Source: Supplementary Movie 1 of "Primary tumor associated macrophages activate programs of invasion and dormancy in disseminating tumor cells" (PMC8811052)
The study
The authors implant a glass window over the lung of living, anaesthetised mice and use multiphoton microscopy to follow single breast tumour cells in the lung. They compare cells that left a primary tumour in the mammary fat pad with cells injected into a tail vein.

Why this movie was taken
It is cited as an example of intravital imaging through the lung window, 24 h after implantation in tumour-bearing mice. Green is a GFP-labelled tumour cell. Red is 155 kDa tetramethylrhodamine dextran injected into the blood, which marks the inside of the vessels. The two panels show the same recording: on the left the red channel was averaged to make the vessel boundaries clearer; on the right are the raw data. The legend does not say which tumour line is shown (mouse E0771-GFP or human MDA-MB-231-GFP). Frame interval, total duration and scale are not given for this movie.

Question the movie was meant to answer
Can a single tumour cell be followed over time in the living lung, and what do its position and shape do relative to the vessels?

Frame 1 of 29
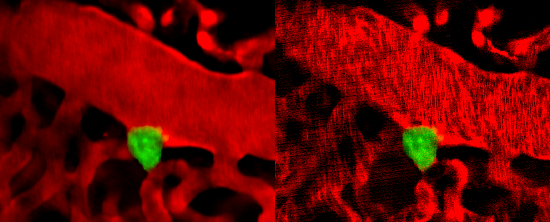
The lung's blood vessels lie beside its air spaces, and here a single GFP-labelled breast tumour cell sits at the edge of a wide vessel, where that vessel meets the capillary bed. The 155 kDa dextran is large enough to stay mostly in plasma, so it outlines the wide vessel, its side branches and the capillary loops. The dark gaps between loops are probably mainly alveolar air. Lung capillaries are about as narrow as red cells, which deform to pass (PMC5234697), so a larger tumour cell arriving through an arteriole could lodge at such an entrance. Whether this wide vessel is an arteriole or a venule is not shown; if it is a venule, the cell would have come through the capillaries or settled there another way. In other work, tumour cells arrested in lung either proliferate inside the vessel or extravasate (PMC11136671), and the recording asks whether this one stays, moves or changes shape.

Blood is flowing: red cells exclude dextran and move during the scan, breaking the raw signal into streaks that averaging smooths away. The tumour cell is compact, with a broad face toward the wide lumen and a tapered end toward the capillaries, as if partly wedged, and a small knob projects along the wall. Beside it lies a bright, streak-free strip of dextran, perhaps slow plasma with few red cells, sheltered by the cell. One optical plane cannot show whether the cell is inside the lumen, crossing the wall or just outside it.

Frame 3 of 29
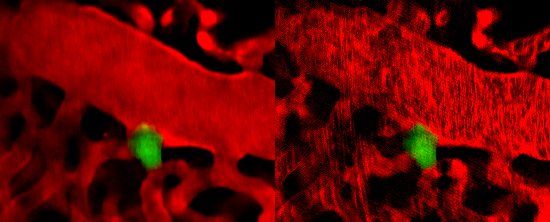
The tumour cell stays lodged at the junction between the wide vessel and the capillary bed while blood keeps streaming past, so it is held firmly enough to resist that flow. Its small knob is gone by frame 2, which could be a retracted protrusion or one that left the optical plane.

By frame 3 the cell's broad lumen-facing side looks pointed and its GFP is dimmer and smoother. In the raw signal, though, the neighbouring capillaries change too: a dextran-filled segment now reaches the cell's flank and the dark air space below it shrinks. Breathing or drift has therefore probably brought a different depth into view, and active reshaping is not established. The averaged vessel map stays fixed, so it cannot reveal such a shift.

This new depth shows plasma in capillaries at the cell's flank and tapered end. The cell is not cutting these branches off from plasma, although they may fill through other loops.

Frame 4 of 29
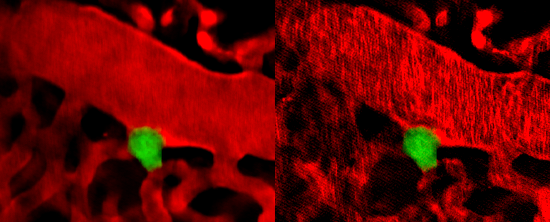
The tumour cell holds its place at the vessel–capillary junction, and its apparent reshaping reverses in a single frame. Its broad face toward the wide lumen and brighter GFP return, while the tapered end still points into the capillary bed. In the raw signal the surroundings revert with it: the air space below the cell widens again and the dextran-filled segment at its flank fades. Cell and tissue changing together strengthens the case that breathing or heartbeat moved the lung through the focal plane, rather than the cell contracting and re-spreading. The pointed profile in frame 3 was therefore probably another slice through the same cell, and the flank capillary probably lies slightly above or below this plane.

Streaks still fill the wide vessel, so blood keeps flowing past without dislodging the cell. Such firm retention could come from wedging, adhesion to endothelium or a position already partly outside the lumen; this frame cannot separate them.

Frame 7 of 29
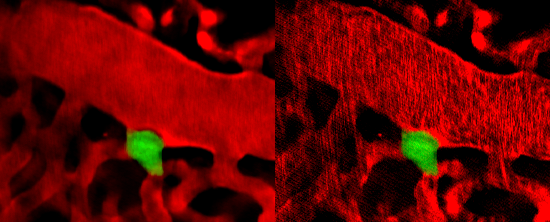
The tumour cell remains anchored at the junction while its lumen-facing edge changes. In frames 5 and 6 a blunt knob rises into the lumen from the shoulder opposite the one that bore the first knob; by frame 7 it is gone, leaving that shoulder as a corner drawn along the vessel wall, and the tapered end reaches slightly farther toward the capillary mouth. Its GFP is nearly as bright there as in the body. The large air spaces beside it keep nearly the same outlines, so some active reshaping is possible, perhaps actin-driven, or the cell may be squeezed passively. Nearby capillary loops still change between frames, however, so a different slice remains a strong alternative, and the cell has not clearly advanced.

The bright plasma strip persists throughout, thickest against the cell and tapering along the wall, which supports a stable sheltered layer over these frames. A thinner bright line also follows the opposite wall, so part of it is probably the normal red-cell-poor layer at vessel walls, with the tumour cell widening it locally.

Elongated streaks in the side branch beyond the neighbouring air space suggest red cells are moving there, so the lodged cell has not stopped local flow.

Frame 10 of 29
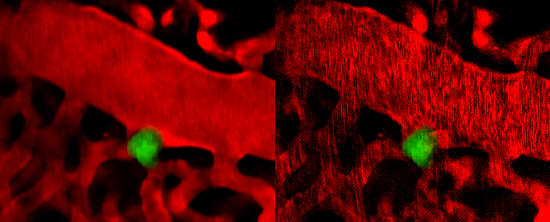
The tumour cell stays lodged at the junction while its tapered end begins to lose GFP relative to the body, from about four-fifths of body brightness in frames 7 and 8 to about two-thirds in frame 9. Either cytoplasm there is thinning or that end is tilting out of the plane. In frame 8 a short knob again projects from its lumen-facing shoulder into the plasma strip, then disappears by frame 9. It matches the site of the knob in frame 1, so this is probably one protrusion moving in and out of the plane, or one that repeatedly extends and retracts, rather than a structure lost early on. A faint process also appears in frame 9 on the opposite flank, toward the neighbouring capillary.

By frame 10 the cell is rounder and dimmer and its tapered end is shorter. The adjoining air space also narrows and the plasma strip breaks into a short block beside the cell, so lung motion probably explains most of this last, abrupt change.

The capillary below the tapered end contains dark gaps in frame 7, probably blood cells, but fills evenly with dextran in frame 9. Its contents are therefore probably changing, with plasma at times passing without red cells. The wedged cell might hold red cells back, though uneven capillary flow or a depth change could look the same.

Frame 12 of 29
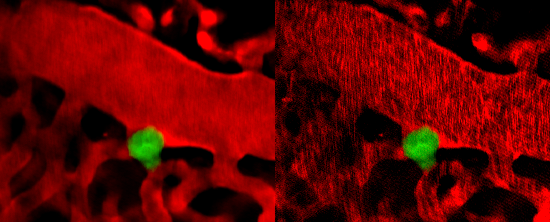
The tumour cell is still held at the junction and has not advanced into the capillary. The most rounded, dim profile of frame 10 was transient: by frame 11 its broad lumen-facing side and brighter GFP are back, together with the open air space and the wedge of plasma beside it, which supports lung motion for that abrupt change. The tapered end does not fully recover. In frames 11 and 12 it carries only about three-fifths of the body's GFP, whereas through frame 7 it nearly matched the body. The cell is therefore becoming a rounder body with a thinner, dimmer tail, either by drawing cytoplasm back or because a slow depth shift cuts it differently.

The capillary below the tapered end also changes. In frame 11 it holds bright plasma around a round dark body about half as wide as the tumour cell, probably a blood cell moving slowly enough to keep its outline; by frame 12 the body is gone and fine streaks fill the loop, consistent with resumed red-cell traffic. Capillaries across the wide vessel also alternate between solid and hollow dextran profiles. On–off capillary flow with breathing has been seen in ventilated, injured rabbit lungs (PMC11618265), and something similar could explain the red-cell-free filling without the tumour cell holding red cells back, although depth shifts still contribute.

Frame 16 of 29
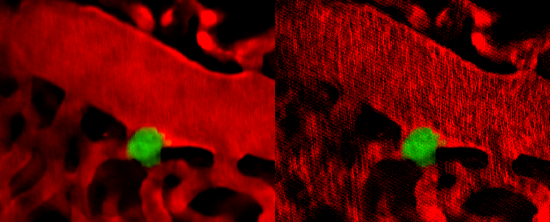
The tumour cell stays anchored, but its two ends now change shape in ways that lung motion explains less well. The tapered end looks longer in frame 14, when the tissue on the cell's far side also shifts, and is drawn into a narrow tip at the capillary mouth in frame 15. By frame 16 it is short and blunt. Surrounding air spaces look closely alike in frames 13 and 15, yet the tip in 15 reaches farther by about a quarter of the body's width. A knob also rises from the lumen-facing shoulder in frame 15, absent in 13; in frame 16 a projection there lies along the wall within the plasma strip instead. I now favour real, reversible protrusions, probably actin-driven or bent by flow, over a purely optical explanation. The knob's GFP overlaps dextran in the raw signal too, so this side probably lies close to plasma, though section thickness prevents proof of contact. There is still no net advance.

Just beyond the tip, the capillary alternates between plasma and cells: plasma fills it in frame 14, round dark bodies, probably blood cells in single file, appear in frame 15, and plasma returns in frame 16. This fits intermittent traffic, with the tapered end not permanently plugging the branch.

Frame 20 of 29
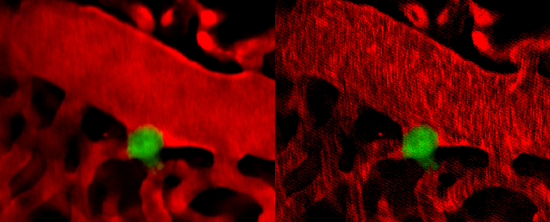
The tumour cell stays anchored and continues to change from a wedge into a round body with a thin tail. Its narrow tip of frame 15 has not returned in frame 18, although the surrounding air spaces look alike in both, so that probe was probably withdrawn. Its lumen-facing projection shrinks to a low shoulder in frame 17 and is gone by frame 18, when a faint process shows on the opposite flank, toward the neighbouring capillary. Frame 19 makes the cell look teardrop-shaped, but nearby air spaces deform, so it is unreliable.

By frame 20 the tail has a thin, dim end split into two small prongs at the capillary mouth. Frames 18 and 20 show very similar surroundings and the tail is present in both, so what is new is the fork and a slight lengthening, less than in frame 15. This may be a small actin-driven protrusion, or cytoplasm drawn out by flow. The tail now carries only about two-fifths of the body's GFP and the bright bulk of the cell lies toward the wide vessel, so the cell is not moving into the capillary.

Streaks in the capillary beyond the tail show that blood cells still pass.

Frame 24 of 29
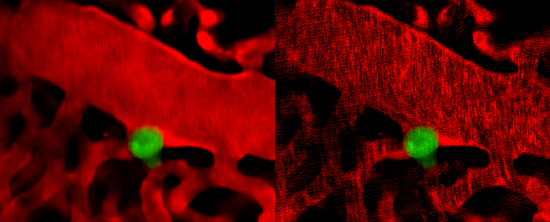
The tumour cell loses the prongs at the end of its tail, while the tail itself and the anchored body stay in place. In frame 21 one short side-prong remains; by frame 22 it is gone, leaving a smooth, blunt, dim end that persists through frame 24. The elongated air space beside it keeps nearly the same outline, so retraction of these small tips is more likely than a depth shift alone, though the distance involved is a small fraction of the cell's length. Extension and loss of such tips would fit actin-driven probing, though flow could also deform a soft process.

A lumen-facing shoulder reappears in frame 21, then rounds off. Its GFP overlaps dextran in the raw signal too, which supports close apposition to plasma, but optical-section thickness still prevents proof of contact.

In frame 21 a dark body, probably a blood cell, interrupts the dextran just beyond the tail, and plasma is back there in frame 22. In frames 23 and 24 the upper part of that capillary then loses most of its dextran while neighbouring loops stay bright. It may be packed with blood cells, briefly unperfused, or slightly out of plane. The sheltered plasma wedge persists, and there is no net advance or evidence of extravasation.

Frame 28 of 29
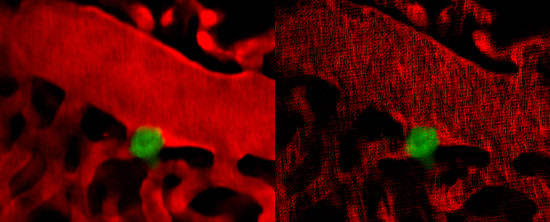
The tumour cell ends this interval lodged at the same junction, with a rounded body and a dim tail toward the capillary. A small pointed knob projects from its lumen-facing shoulder in frame 25, near the site used in frames 1, 8 and 16, and is only a low shoulder by frame 28. In frame 27 the whole cell lengthens and the tail brightens, but air spaces on its far side blur and deform in the same frame, and both revert by frame 28, so lung motion is the likelier cause. The tail is otherwise still fading, to about a quarter of the body's GFP in frames 26 and 28.

The plasma wedge beside the cell is bright and nearly streak-free in frame 24, collapses in frame 26 to no more than the open lumen, and is back in frame 27. In frame 28 both dextran and GFP dim together, probably optically, but the wedge still stands out from the lumen. Red cells probably sweep into it at times, so the sheltered layer is persistent rather than fixed.

The capillary beyond the tail refills with plasma around a dark body in frame 25, then is mostly dark in frames 26 to 28, so its filling stays intermittent. Streaks in the neighbouring side branch indicate continued flow, without visible tumour-cell advance.

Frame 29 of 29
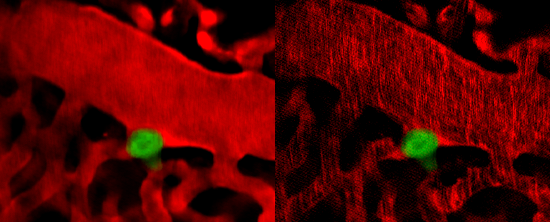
The tumour cell ends the recording still lodged at the vessel–capillary junction. Its body is a broader, smoother oval and its tail is slightly longer and brighter toward the capillary mouth than in frame 28. The elongated air space beside it barely changes, and both GFP and dextran recover some brightness in this frame, so a depth or focus shift and modest re-extension both remain possible. A dimmer centre in the GFP suggests a slice through an organelle-rich or nuclear region, though GFP alone cannot identify it.

The plasma wedge beside the cell is still bright, though narrower, while red-cell streaks fill the wide vessel.

Across the movie this single cell stays anchored against flow, but it does not keep its shape. It begins as a wedge whose tapered end is nearly as bright as its body and ends as a round body with a tail at about a third of the body's GFP, the bright bulk having shortened by about a third toward the wide vessel. The fading continues among frames whose surroundings match well, so it is probably partly real rounding or withdrawal of cytoplasm, although slow depth drift, evident in the neighbouring loops, contributes. Small protrusions come and go on top of this. The cell shows no net migration, and a single plane cannot show whether it is inside the vessel or has begun extravasating.

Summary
In the lung, wide vessels connect with narrow capillaries around air spaces, so a circulating tumour cell can lodge where the path narrows, although this movie does not show whether the wide vessel is an arteriole or a venule. Here one GFP-labelled breast tumour cell stays at such a junction from frame 1 to 29 (frame interval not given), while streaks from moving red cells show continued flow in the wide vessel. Wedging, adhesion to endothelium or a position partly outside the lumen could each hold it. Its main lasting change is gradual: a wedge with a bright tapered end becomes a round body with a thin, dim tail. The tail's GFP falls from about nine-tenths of the body's to about a third, and the bright bulk shortens by about a third toward the wide vessel. Small protrusions come and go without net advance: lumen-facing knobs (frames 1, 5–6, 8, 15–16, 25), a narrow tip at the capillary mouth (frame 15) and small prongs on the tail (frames 20–21). Some of this is probably actin-driven, but breathing or drift explains abrupt changes in frames 3, 10, 19 and 27. Nearby capillaries alternate between plasma and blood cells, so local flow continues, at least intermittently.

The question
The movie answers this partly. It shows clearly that a single tumour cell can be followed in the living lung: the same cell is recognisable at the same junction in all 29 frames, though total duration is unknown. Its position is stable, with its body against the wide vessel and its tapered end toward a capillary. Its shape is less certain. The best evidence for a real protrusion and withdrawal is the narrow tip and knob of frame 15, absent in frames 13 and 18 although the surrounding air spaces look alike in all three. The slow rounding also continues among well-matched frames, but the plane drifts over the whole movie, so its full size is uncertain. One plane cannot show whether the cell is inside the lumen, crossing the wall or outside it, so extravasation is neither shown nor excluded.

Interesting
1. The tumour cell's tapered end steadily loses GFP while its body rounds up on the side of the wide vessel, with brief tips extending from it (frames 15, 20–21). It may be drawing cytoplasm out of the capillary mouth while still probing, or tilting slowly out of plane. I am moderately confident the brief tips are real and less confident about the rounding. Fast, breathing-gated z-stacks with an F-actin reporter, plus actin inhibition, would test this.

2. Plasma with few red cells often collects in a wedge beside the cell, although it disappears in frame 26 and returns in frame 27. The cell may create a low-shear pocket that eases adhesion. Confidence is low to moderate, because plasma also lines vessel walls elsewhere. Labelled red cells and line-scan velocities, compared with cell-free junctions, would test it.

3. The capillary beyond the cell switches between plasma and blood cells (frames 1–25) and is mostly dark in frames 23–24 and 26–28. This is probably ordinary on–off flow, described with breathing in ventilated, injured rabbit lungs (PMC11618265), though the cell might alter it or the plane may miss the segment; confidence in the cell's involvement is low. Labelled red cells and leukocytes, recorded in matched capillaries with and without tumour cells, would separate these.

